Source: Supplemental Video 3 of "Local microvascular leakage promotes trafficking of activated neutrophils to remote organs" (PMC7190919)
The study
The authors use confocal intravital microscopy of the cremaster muscle in living, anaesthetised mice to follow neutrophils and vessel leakage together during acute inflammation, and ask whether the two are related.

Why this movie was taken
It is part of the basic description of how individual neutrophils behave at the vessel wall after ischemia/reperfusion injury (40 min ischemia, then reperfusion). It shows a post-capillary venule of a LysM-EGFP-ki mouse. Green: GFP-bright neutrophils. Red: endothelial cell junctions, labelled in vivo with an AF647 anti-CD31 antibody. Images are 3D renderings of confocal z-stacks. The movie has luminal views and a cross section of one selected neutrophil; it opens on a wide view (scale bar 20 µm) and ends on a close-up (scale bar 5 µm). Frames are labelled "Post reperfusion". A printed clock reads 0:00:03 in the first frame and apparently 0:00:32 in the last; its units are not stated and the last reading is blurred. The frame interval is not given, and many frames are repeats.

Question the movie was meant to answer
How does the selected neutrophil move relative to the endothelium during reperfusion, and where is it at each stage?

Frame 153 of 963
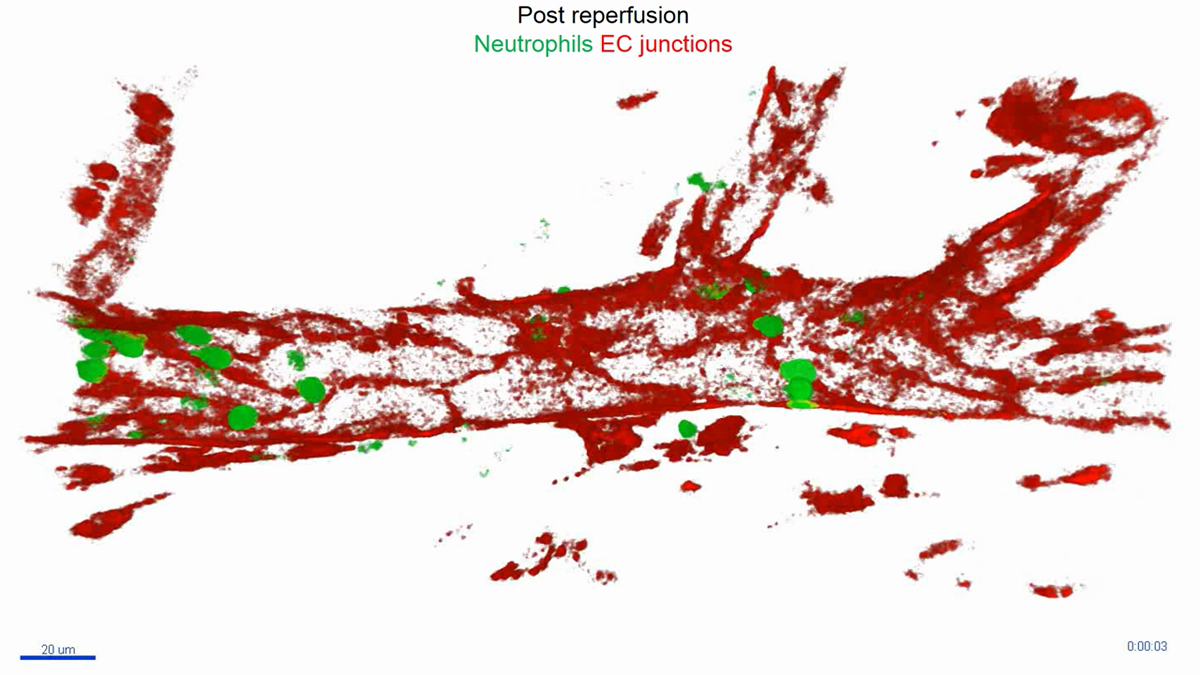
This post-capillary venule is where neutrophils leave the blood in inflamed muscle. Its wall is an endothelial monolayer sealed by junctions, which anti-CD31 outlines here as a mesh of elongated cell borders; tributaries join it, and CD31-positive pieces outside are probably capillaries only partly captured. Pericytes and basement membrane, both unlabelled, lie beyond the endothelium.

In venules generally, reperfusion after ischemia activates the endothelium: selectins slow neutrophils into rolling, chemokines activate their integrins, and binding to ICAM-1 lets them arrest, crawl and cross, mostly between endothelial cells. The same junctions restrain plasma leakage, hence the study's interest in whether the two events are linked. This movie will follow one neutrophil's position relative to that barrier.

At this point recruitment has begun, but most GFP-bright neutrophils still appear to be associated with the venule. About a dozen lie within its outline, crowded at one end with a smaller group farther along, and many are compact and rounded, roughly 7–8 µm across, as expected of cells not yet strongly spread or squeezing through. Few GFP-bright bodies lie outside, so exit seems limited. A single frame cannot separate rolling from firm adhesion, and this projection cannot securely place each cell on the luminal side.

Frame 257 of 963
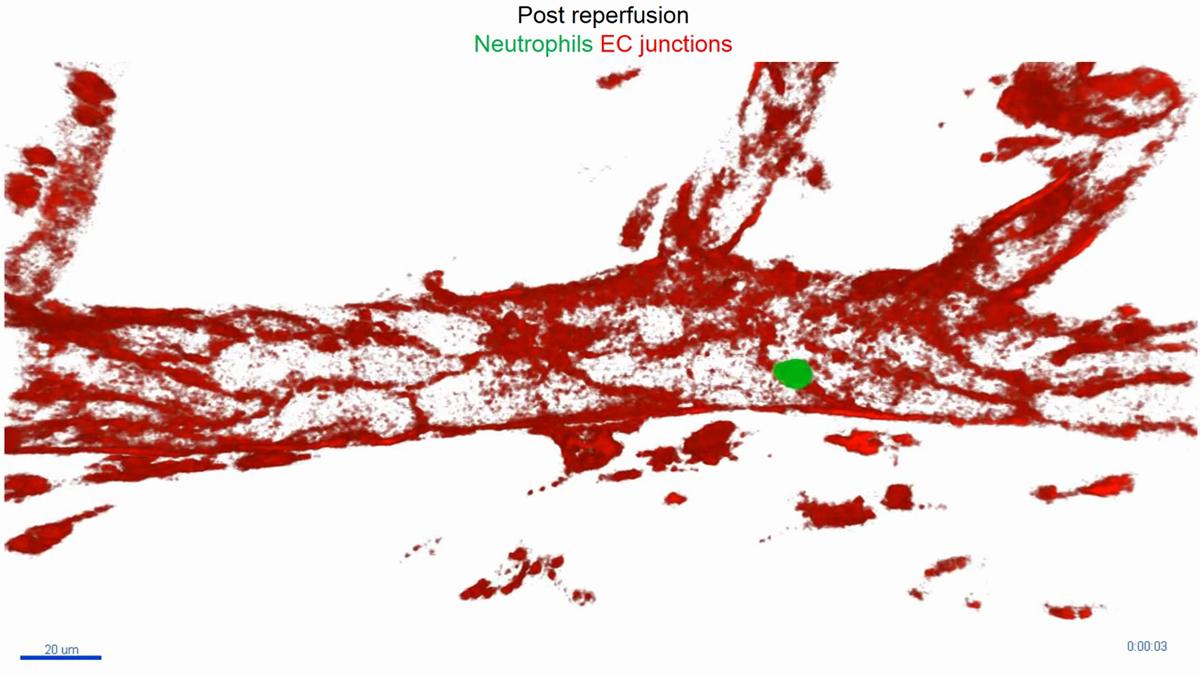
The venule itself did not change here: the clock stays at 0:00:03 and the CD31 junction mesh is the same, so this is one time point shown throughout. The other neutrophils fade from view together, wherever they lie, because the rendering removes them to single out one cell. They have not detached, been washed away or emigrated, and the venule is still as crowded as before.

The selected neutrophil was the upper member of the small stacked group near the venule's side wall. Alone, it is compact and slightly oval, about 9 by 7 µm, with no obvious leading protrusion or narrowed waist. That would fit a cell held at the wall before crossing, probably by integrins binding ICAM-1, though one time point cannot show arrest. CD31-positive borders run close by, so an exit route may be near, but this face-on projection cannot tell whether the cell is luminal, within a junction or already beneath the endothelium.

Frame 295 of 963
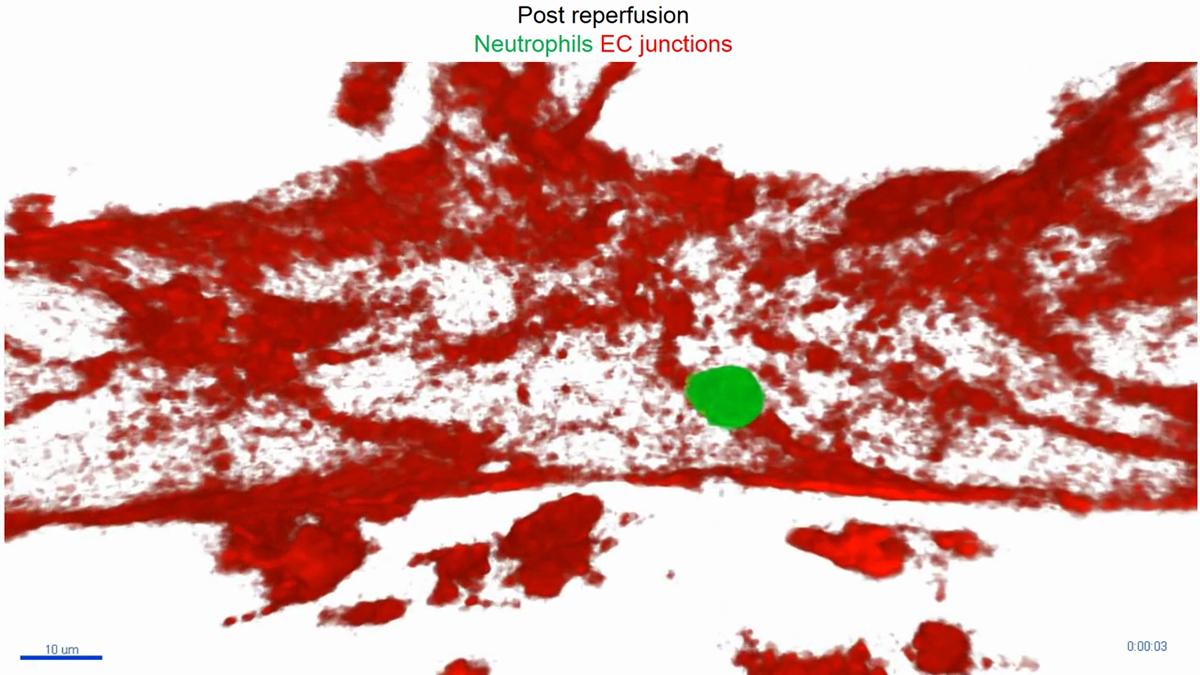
The neutrophil and venule wall have not changed: the clock still reads 0:00:03, and the view only moves closer. By the new scale bar the cell is still about 9–10 by 8 µm, rounded and without a visible protrusion, so its apparent growth is not spreading.

The closer view does refine where it sits. One CD31-rich border reaches the neutrophil from the tributary side, and another leaves its opposite flank toward the venule's side wall. The cell therefore probably overlies an endothelial junction, perhaps a meeting point of several cells, rather than merely having one nearby. In other inflamed venules, neutrophils often cross at such multicellular junctions, where ICAM-1 and CD31 can guide them.

Overlap is not passage, though: the neutrophil hides the border beneath it, and no CD31-lined pore is visible around it. The fainter speckle between borders is probably CD31 on the endothelial surface or background, not gaps opening.

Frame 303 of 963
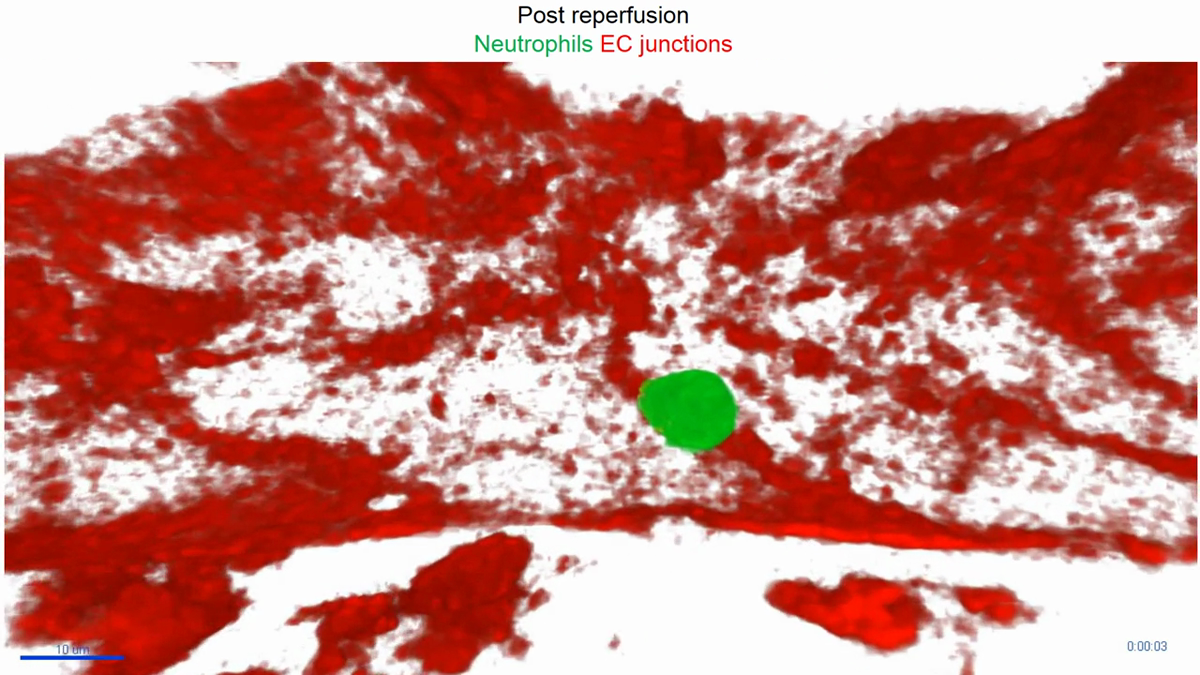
The neutrophil has not visibly moved or changed shape: the clock still reads 0:00:03, and against the enlarging scale bar the cell remains about 9 by 8 µm. With the biological moment held still, these views say nothing about whether it is arrested or how fast it might crawl.

Its relation to the barrier also holds as the view closes in, with CD31-rich borders still meeting the cell on opposite flanks, so a position over a junction remains likely. The flank facing the tributary-side border is slightly angular, but no protrusion enters that border and no CD31-lined pore surrounds the cell.

A small CD31-free spot in the venule's side wall, roughly 30 µm from the neutrophil, becomes easier to see. Because the time point is unchanged, it is not a gap opening now; it may be a space between overlapping borders or patchy labelling, and without a plasma tracer it cannot be called a leak.

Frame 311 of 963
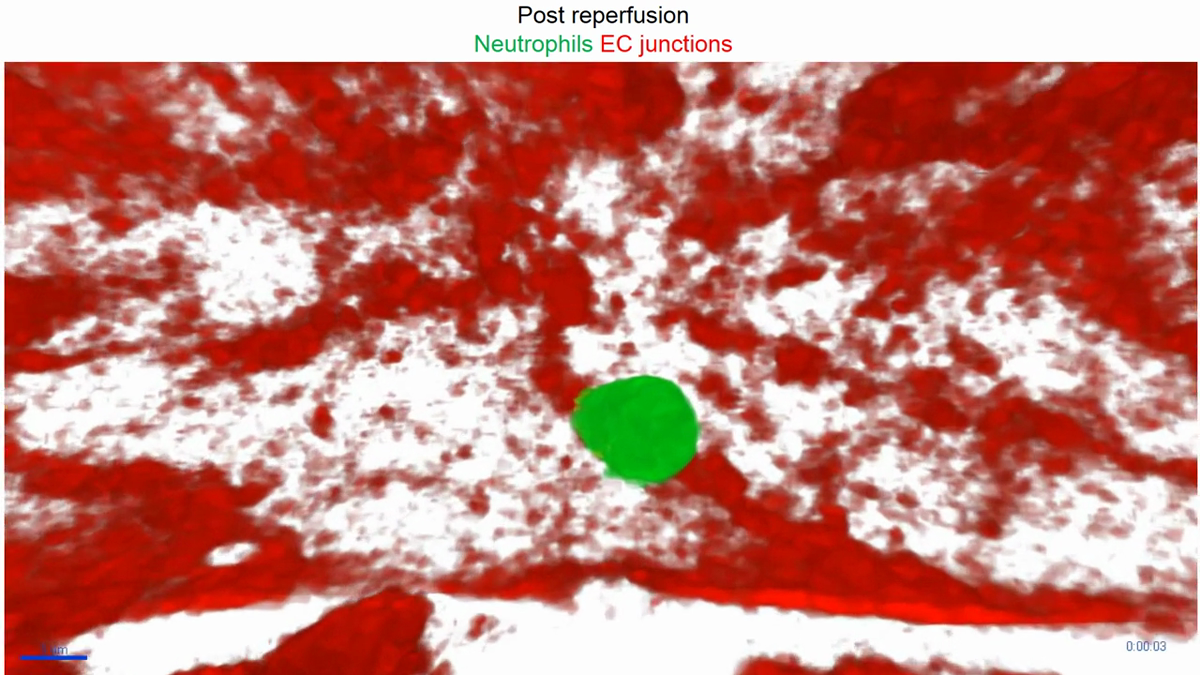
The neutrophil and the venule wall did not visibly change. The clock still reads 0:00:03, and the cell remains about 9 by 8 µm if the shortened scale bar now marks 5 µm. The CD31-rich borders still meet the cell on the same two flanks, and the CD31-free spot in the side wall enlarges only in step with everything else, so no gap is opening.

The closer view does show how little this face can say about crossing. Beside the neutrophil the CD31-rich borders appear roughly 3–4 µm wide, far broader than a real endothelial contact, probably because the label is blurred or the junctions overlap obliquely in depth. A narrow opening, or a thin process pushed between endothelial cells, could therefore go unseen here. The rounded body fits a cell that has not begun to squeeze through, but its side of the endothelium remains unresolved without a cross section.

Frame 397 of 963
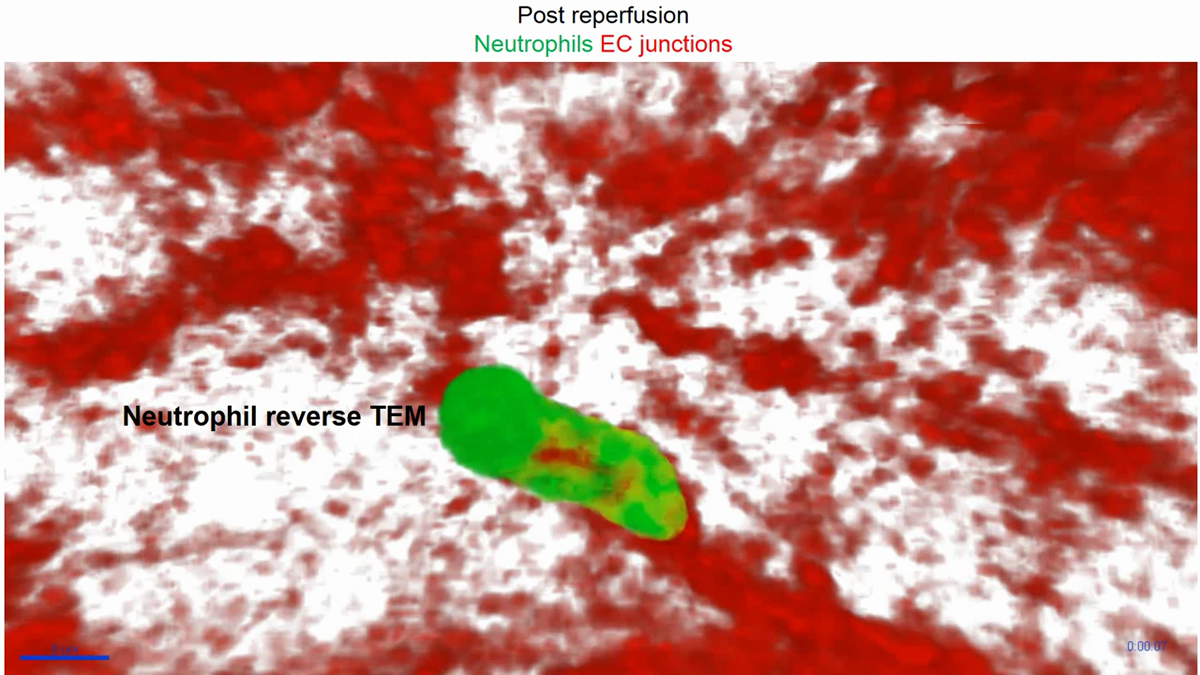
The neutrophil has started across the endothelium and now appears to straddle it. With the clock advancing to about 0:00:07, it first stayed rounded over the junction, shrinking from about 9 to 7–8 µm, then abruptly became a body about 15–16 µm long. Its rounded end stays near the original site and is uncovered by CD31. The rest extends along the border toward the side wall and is overlaid by patchy CD31 signal. Seen from the lumen, this suggests a luminal rear and a sub-endothelial front, and makes the earlier rounded cell probably luminal.

Actin-driven protrusion probably leads the front through the junction while the rear follows. The earlier shrinkage may mean that some of the body was already below, though a cross section is needed to confirm this.

The on-screen label says reverse transendothelial migration (TEM), but this step looks like outward passage; no return to the lumen has been seen yet.

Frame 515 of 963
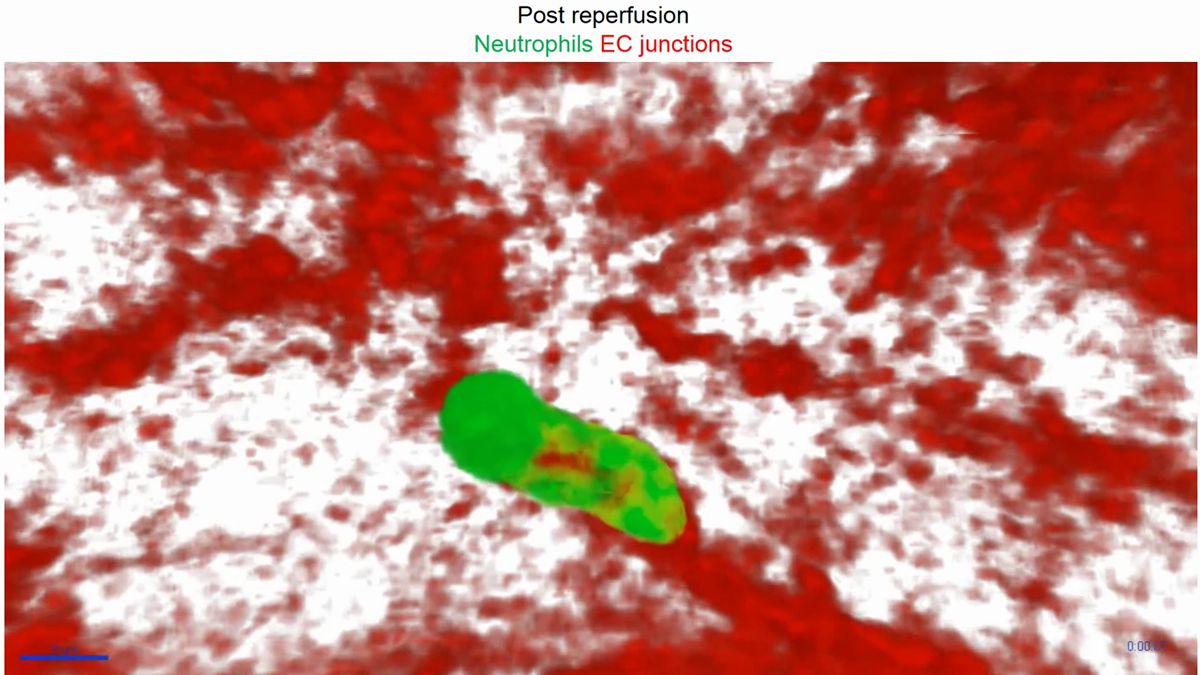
The neutrophil is held partway through the endothelium, and the pore it is using can now be seen. The clock appears unchanged at about 0:00:07, so the cell's disappearance and return is only the rendering removing it; it did not leave the junction.

The CD31 layer beneath has an irregular opening, roughly 2–3 µm across, which the authors mark as the entry pore. It lies where the uncovered rounded end meets the CD31-overlaid body, supporting a luminal rear and sub-endothelial front. A neutrophil 7–8 µm wide must deform to pass, while endothelial cells probably part their VE-cadherin contacts locally, although patchy labelling makes the pore's edge uncertain.

A second, smaller CD31-ringed gap, about 2 µm long, lies near the far end, where a patch of the neutrophil shows through uncovered. Until 0:00:06 this spot belonged to an unbroken CD31-rich border, so the gap came with the front: the cell probably pushed the border aside or stretched the endothelium thin as it moved in beneath. CD31 alone cannot say whether that is a true opening, and no part of the cell re-emerges there.

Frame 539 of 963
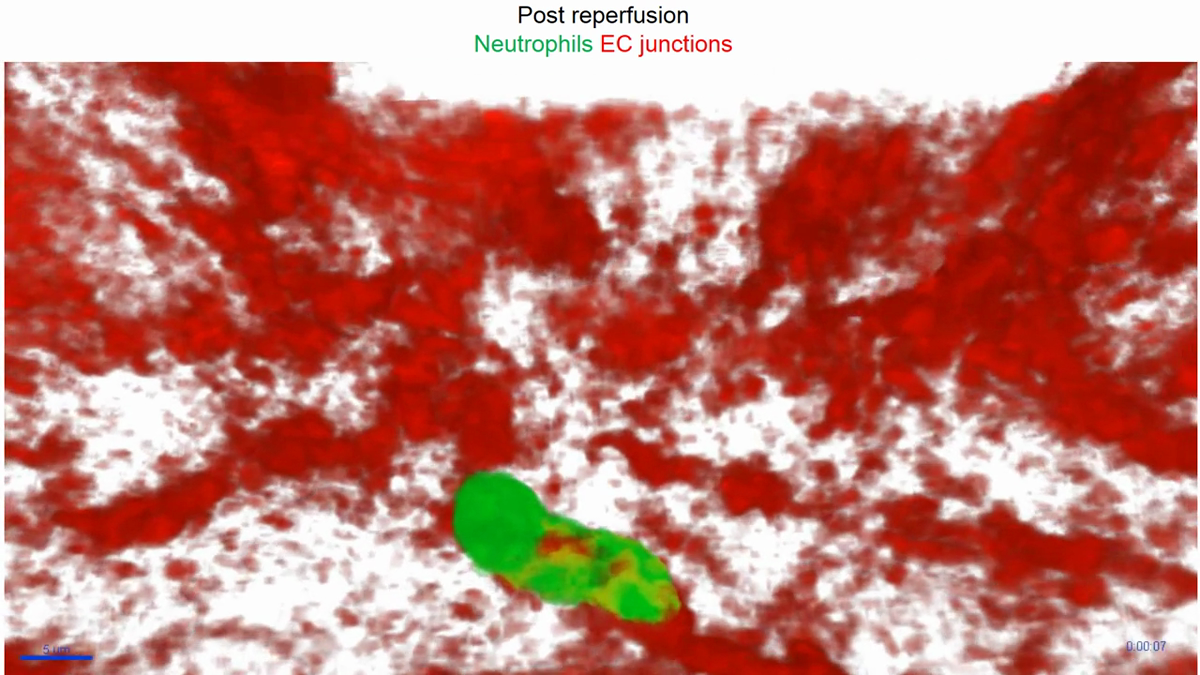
The neutrophil did not visibly move: the clock still reads 0:00:07, and the cell keeps its 15–16 µm length and two-part shape while the rendering tilts and pulls back. It is still caught partway through the endothelium, and nothing here shows how long it stays there.

The oblique angle modestly strengthens the straddling reading. The rounded end remains free of CD31, while the CD31 patches over the elongated part stay largely in register with it as the view tilts. They therefore probably belong to endothelium closely draped over the front, not to a distant wall projected across it. The wall now appears to rise on both sides like a trough, consistent with looking in from the lumen.

The CD31-ringed bare patch at the far end also persists, so it is not a chance effect of one viewing angle. The border was continuous there before the front arrived, which fits endothelium parted or stretched over the advancing cell, and no part of the cell clearly emerges there.

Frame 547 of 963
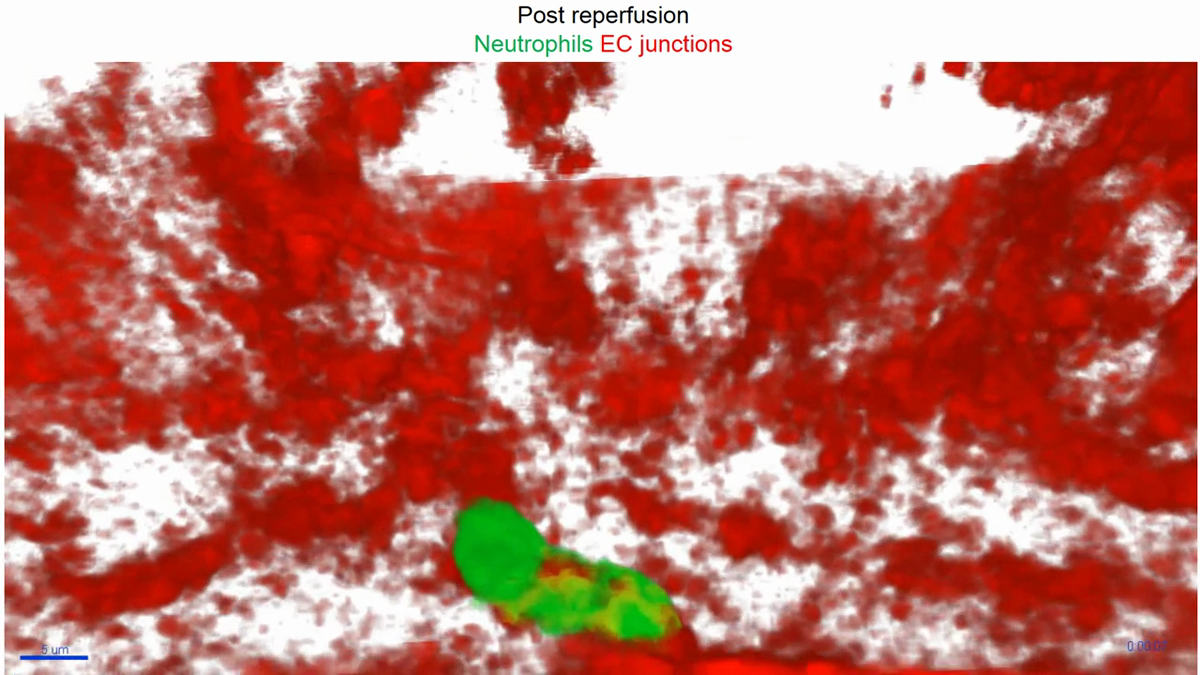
The neutrophil has not visibly moved and remains partway through the endothelium. The clock, where readable, still shows 0:00:07, and the cell's slightly flatter outline comes from the steeper viewing angle, not from contraction.

Its two-part relation to the barrier survives this further tilt. The rounded end stays free of CD31 and now stands out against the tributary-side border behind it, while CD31 still covers much of the elongated part. This continues to favour a luminal rear and a front beneath closely draped endothelium, although only an edge-on section can confirm it. The bare patch at the far end also persists, without a process emerging through it, so there is still no evidence of return to the lumen.

The endothelium now ends along an unusually straight edge, which is probably where the rendered volume was cut away, not a torn wall or leakage site. The CD31-positive pieces beyond it probably belong to other parts of the vascular network coming into view.

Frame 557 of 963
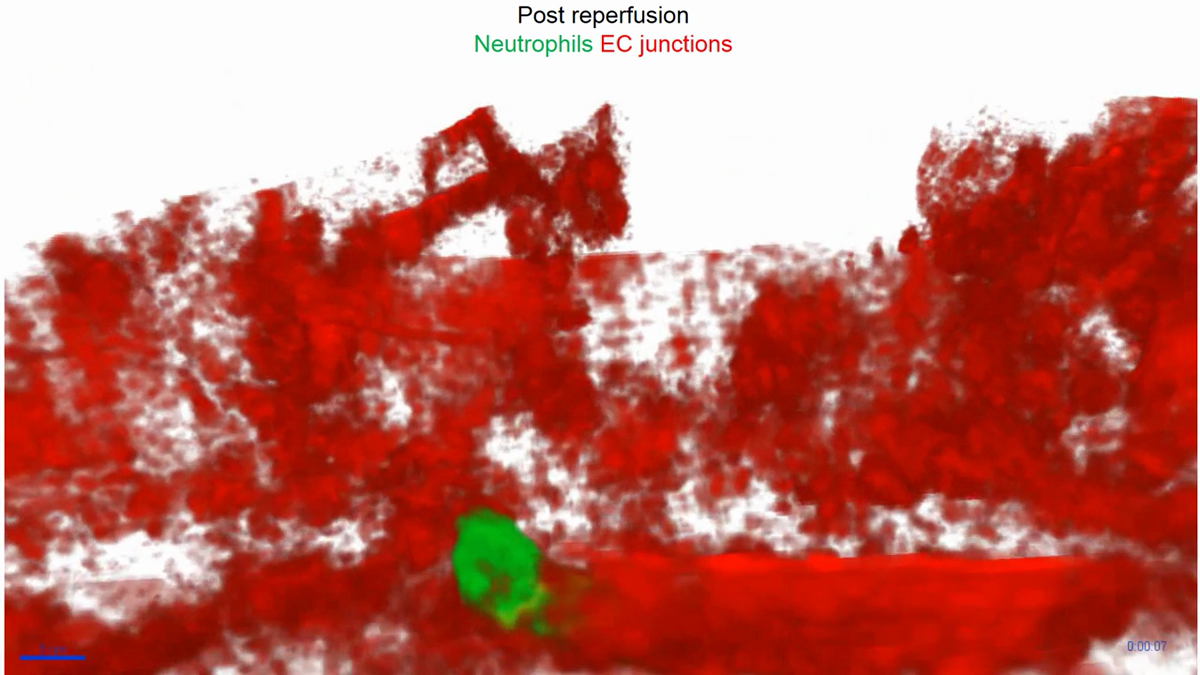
The neutrophil has not moved or pulled in its front: the clock still reads 0:00:07. As the view tilts toward edge-on, a CD31-rich sheet comes between us and the cell, hiding the elongated part from its lower side upward until only a faint trace remains. The rounded end stays at the same site, about 7 by 8–9 µm and mostly uncovered, with CD31 starting to overlap its lower margin.

This contrast fits a rear still in the lumen and a front beneath the endothelium, but is weaker evidence than it looks. The sheet's straight upper edge suggests a wall cut by the rendered volume, and such a wall would hide anything behind it, luminal or not. Only a section through the cell can settle this.

Beyond the far edge, the CD31-positive pieces now join into a branching loop, supporting the earlier guess that they are neighbouring small vessels.

